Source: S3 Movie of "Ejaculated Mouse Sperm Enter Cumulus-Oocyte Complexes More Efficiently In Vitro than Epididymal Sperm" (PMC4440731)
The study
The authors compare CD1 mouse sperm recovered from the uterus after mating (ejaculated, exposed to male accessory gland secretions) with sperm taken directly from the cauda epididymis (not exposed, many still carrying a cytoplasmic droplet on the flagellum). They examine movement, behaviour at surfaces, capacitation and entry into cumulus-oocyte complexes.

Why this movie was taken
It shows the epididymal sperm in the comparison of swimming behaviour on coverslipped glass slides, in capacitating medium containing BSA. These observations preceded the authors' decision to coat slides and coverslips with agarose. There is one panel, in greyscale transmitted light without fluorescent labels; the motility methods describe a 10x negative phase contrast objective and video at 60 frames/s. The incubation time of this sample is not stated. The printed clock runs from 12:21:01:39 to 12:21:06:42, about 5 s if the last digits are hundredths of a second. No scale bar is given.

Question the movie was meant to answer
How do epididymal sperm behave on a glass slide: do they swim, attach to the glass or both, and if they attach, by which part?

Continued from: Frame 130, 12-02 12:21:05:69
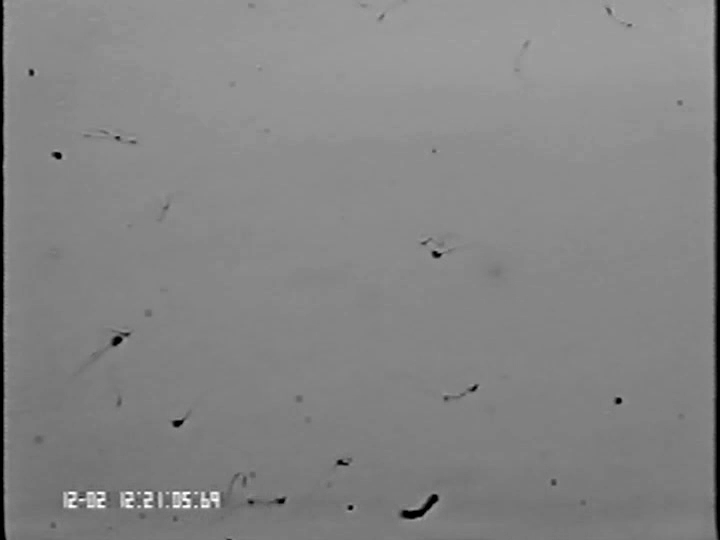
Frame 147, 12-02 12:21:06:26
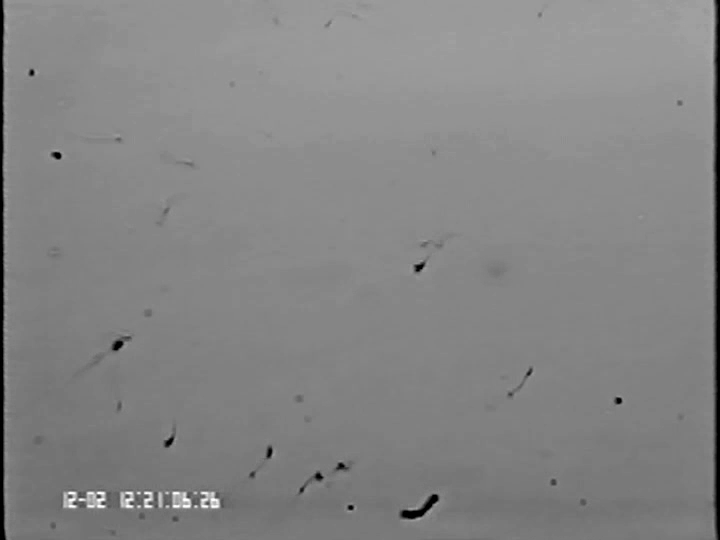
The free sperm keep escaping their neighbours. The newcomer from the left swims off beyond the straight sperm, which stays where it was left, so their engagement was brief and not capture. The hairpin cell near the clock extends and advances head-first at less than half the central swimmer's rate, and hooks deeply twice more at the same interval of nearly 0.2 s, the last time toward the other side. A rhythm near 5–6 Hz, about half that of the straight swimmers, with deep bends and poor progress is what hyperactivated mouse sperm tend to show (3.7 Hz in one example [PMC4354980]), so this cell may be hyperactivated; a single cell does not prove it. The swimmer beside it arches, then steers up toward a stationary folded cell, gaining little in the last 0.10 s; no bond is evident. The central sperm covers about 1.5 visible lengths, swinging onto a steeper course.

The dark-bodied cell has passed beneath the W-shaped sperm and moves on, while that sperm stays put. It and the dark-fronted cell creep about a third as fast as the central swimmer, each curving in the same direction along its own leading body. Weak, one-sided propulsion under surface drag is therefore likelier than flow, which would move them alike. The long-tailed cell shows no beat.

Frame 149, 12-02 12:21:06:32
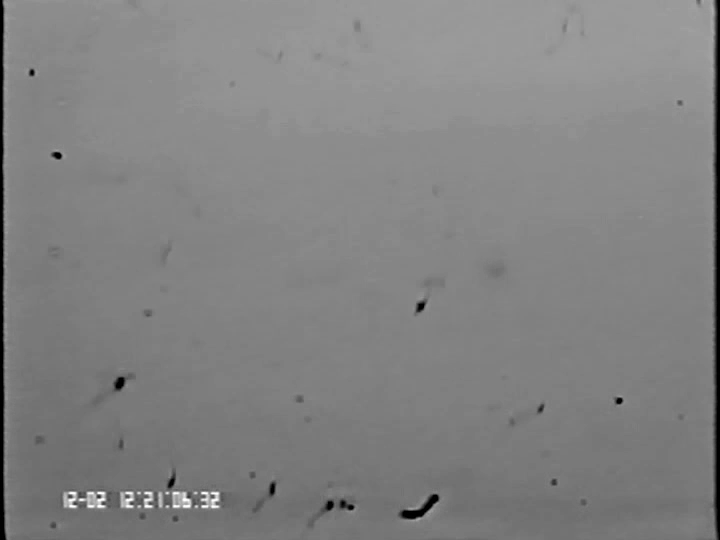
The free sperm keep beating as the field is displaced again. Cells at different depths shift by nearly the same large distance in 0.06 s, which fits the slide being moved rather than flow or swimming. Relative to that shift, the central sperm swings its axis from steep to shallow and gains perhaps a quarter to a third of a visible length. Its two dense bodies keep their spacing, again favouring a retained droplet. The swimmer that was steering toward the folded cell advances until its head nearly reaches it; contact is unresolved.

The hairpin cell gains little. The apparent rear dense body on it in the previous frame was at least partly optical dirt, because a round body stays there as the cell moves off, so it should not be counted as a droplet.

The long-tailed, W-shaped and dark-bodied cells keep station, with no new evidence about the attached part. Paler tails probably reflect focus.

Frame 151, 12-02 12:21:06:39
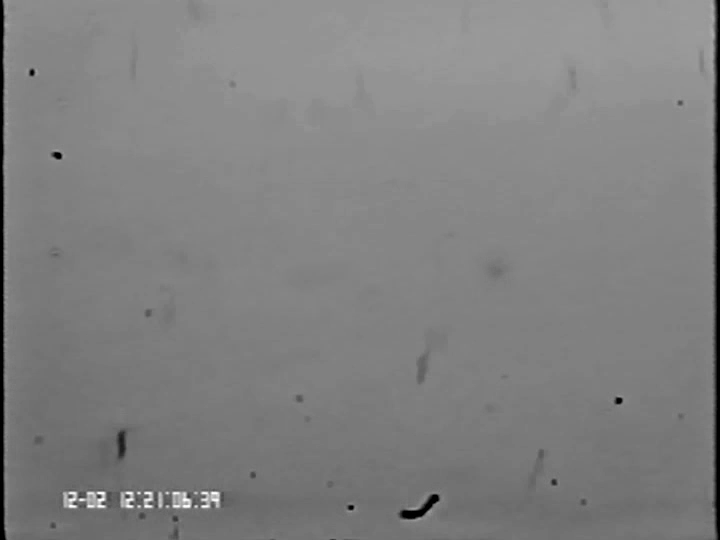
The interval mainly shows the slide being moved again. The long-tailed sperm, the dark-bodied cells and fainter cells at other depths shift together by nearly the same large distance in 0.07 s, which rules out swimming as the cause. Motion blur smears the cells along the shift, so tail shape and beat phase cannot be judged for most of them.

The one clear exception is the sperm with two dense bodies, probably the central swimmer. It lags the shared shift by about a third of its visible length on its head side, so it is still propelling itself head-first. Its axis also looks steeper, as expected from continued yaw, though blur could exaggerate this.

The long-tailed sperm moves with the field, as a cell held on the glass would, but a passive cell would do the same, so its attached part remains unidentified. The swimmers near the clock reach the field's edge, so whether one bound the folded cell cannot be resolved. The thick curved body below stays fixed and is therefore optical dirt.

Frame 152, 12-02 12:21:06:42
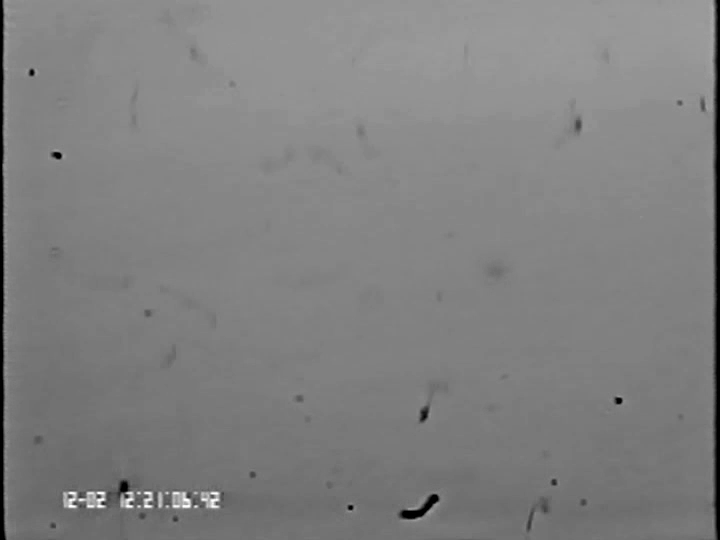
The sperm are carried together by another movement of the slide, so this 0.03 s adds little about their own propulsion. Dark-bodied cells and faint cells at other depths shift by nearly the same distance, while the dirt on the optics stays put. Less blur now shows compact dense bodies with thin, pale tails where there were streaks, so the elongated bodies in the previous frame were not changes in cell shape. A sperm near the lower right shows a bent outline, but blur hid its earlier shape, so a new flagellar bend cannot be claimed.

Across the clip, these epididymal sperm split into free swimmers that pass their neighbours, one of them after a brief entanglement with a quiet cell, slow creepers on curved paths probably under surface drag, and quiet cells. Most of the quiet cells, the long-tailed one included, do not beat and slip slowly together, so they look immotile rather than glued down; only the W-shaped cell keeps its place. No sperm beats around a fixed head or any other fixed part, so the movie supports free swimming and gives little evidence of attachment.

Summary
These epididymal sperm swim when dynein-driven flagellar bends push an unheld cell forward. From 12:21:01:39 to 01:99, slide movement shifts the field together, but swimmers still advance head-first relative to their neighbours. Their beat fits roughly 8–10 Hz, near the limit of this sampling, and agrees with 8.7 Hz for activated mouse sperm in other work [PMC4354980]. From about 02:59 to 06:26, with the field nearly still, free sperm travel in different directions at about 3.5–4 head-to-droplet spacings per second, near 100 µm/s if that spacing is 25–30 µm. Several keep a second dense body behind the head, very probably a retained cytoplasmic droplet, since the companion film of sperm with droplets shows the same form. Two dark-bodied cells creep body-first, at up to about a third of that speed, along paths that curve the same way. At left, a newcomer is held up for about 0.4 s against a quiet straight sperm, drags it forward and then swims free (05:12–05:62). Near the clock one cell makes deep hairpin bends at 5–6 Hz. The long-tailed cell and other quiet cells do not beat. From 06:32 to 06:42 the slide moves again and blur hides most beating.

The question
Mostly answered: these epididymal sperm swim freely, and the movie gives little evidence that they attach to the glass. Free cells change position while others stay (especially 04:39 and 05:22), and none is caught by the surface. No cell shows a fixed point with the rest sweeping round it. In the companion film of ejaculated sperm that pattern is plain: heads stay within a small fraction of their own length for 5 s while tails swing. Here the long-tailed cell keeps a constant tail angle and, with its quiet neighbours and a nearby particle, slips by about half a head-to-droplet spacing over some 4 s, so it is probably immotile and not anchored. Only the W-shaped cell keeps its place; it may be stuck, but it does not beat and its contact point cannot be seen. An attached part is therefore not identified, and a five-second clip cannot give proportions.

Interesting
Several sperm with a second dense body keep pace with other swimmers (04:39–05:69), so a retained droplet may not prevent progressive swimming. I am fairly confident these are droplets and less sure there is no cost. High-speed tracking with a droplet stain could compare speed and beat with and without them.

The dark-fronted cell beside the clock turns through more than half a circle at a steady slow pace (02:22–06:26). Mouse sperm that fail to roll swim in circles [PMC4354980], so this may be a non-rolling cell near a surface; the path is clear, the cause is not. Imaging head orientation, with passive beads to measure flow, would test it on bare and agarose-coated glass.

The newcomer's entanglement shows that a beating sperm can be slowed by another cell and not by the glass, and can move a quiet cell that looked stuck. My confidence in the contact is high; whether the cells adhered or merely pushed is open. Higher magnification at the heads, or repeating it with fixed cells, would tell.

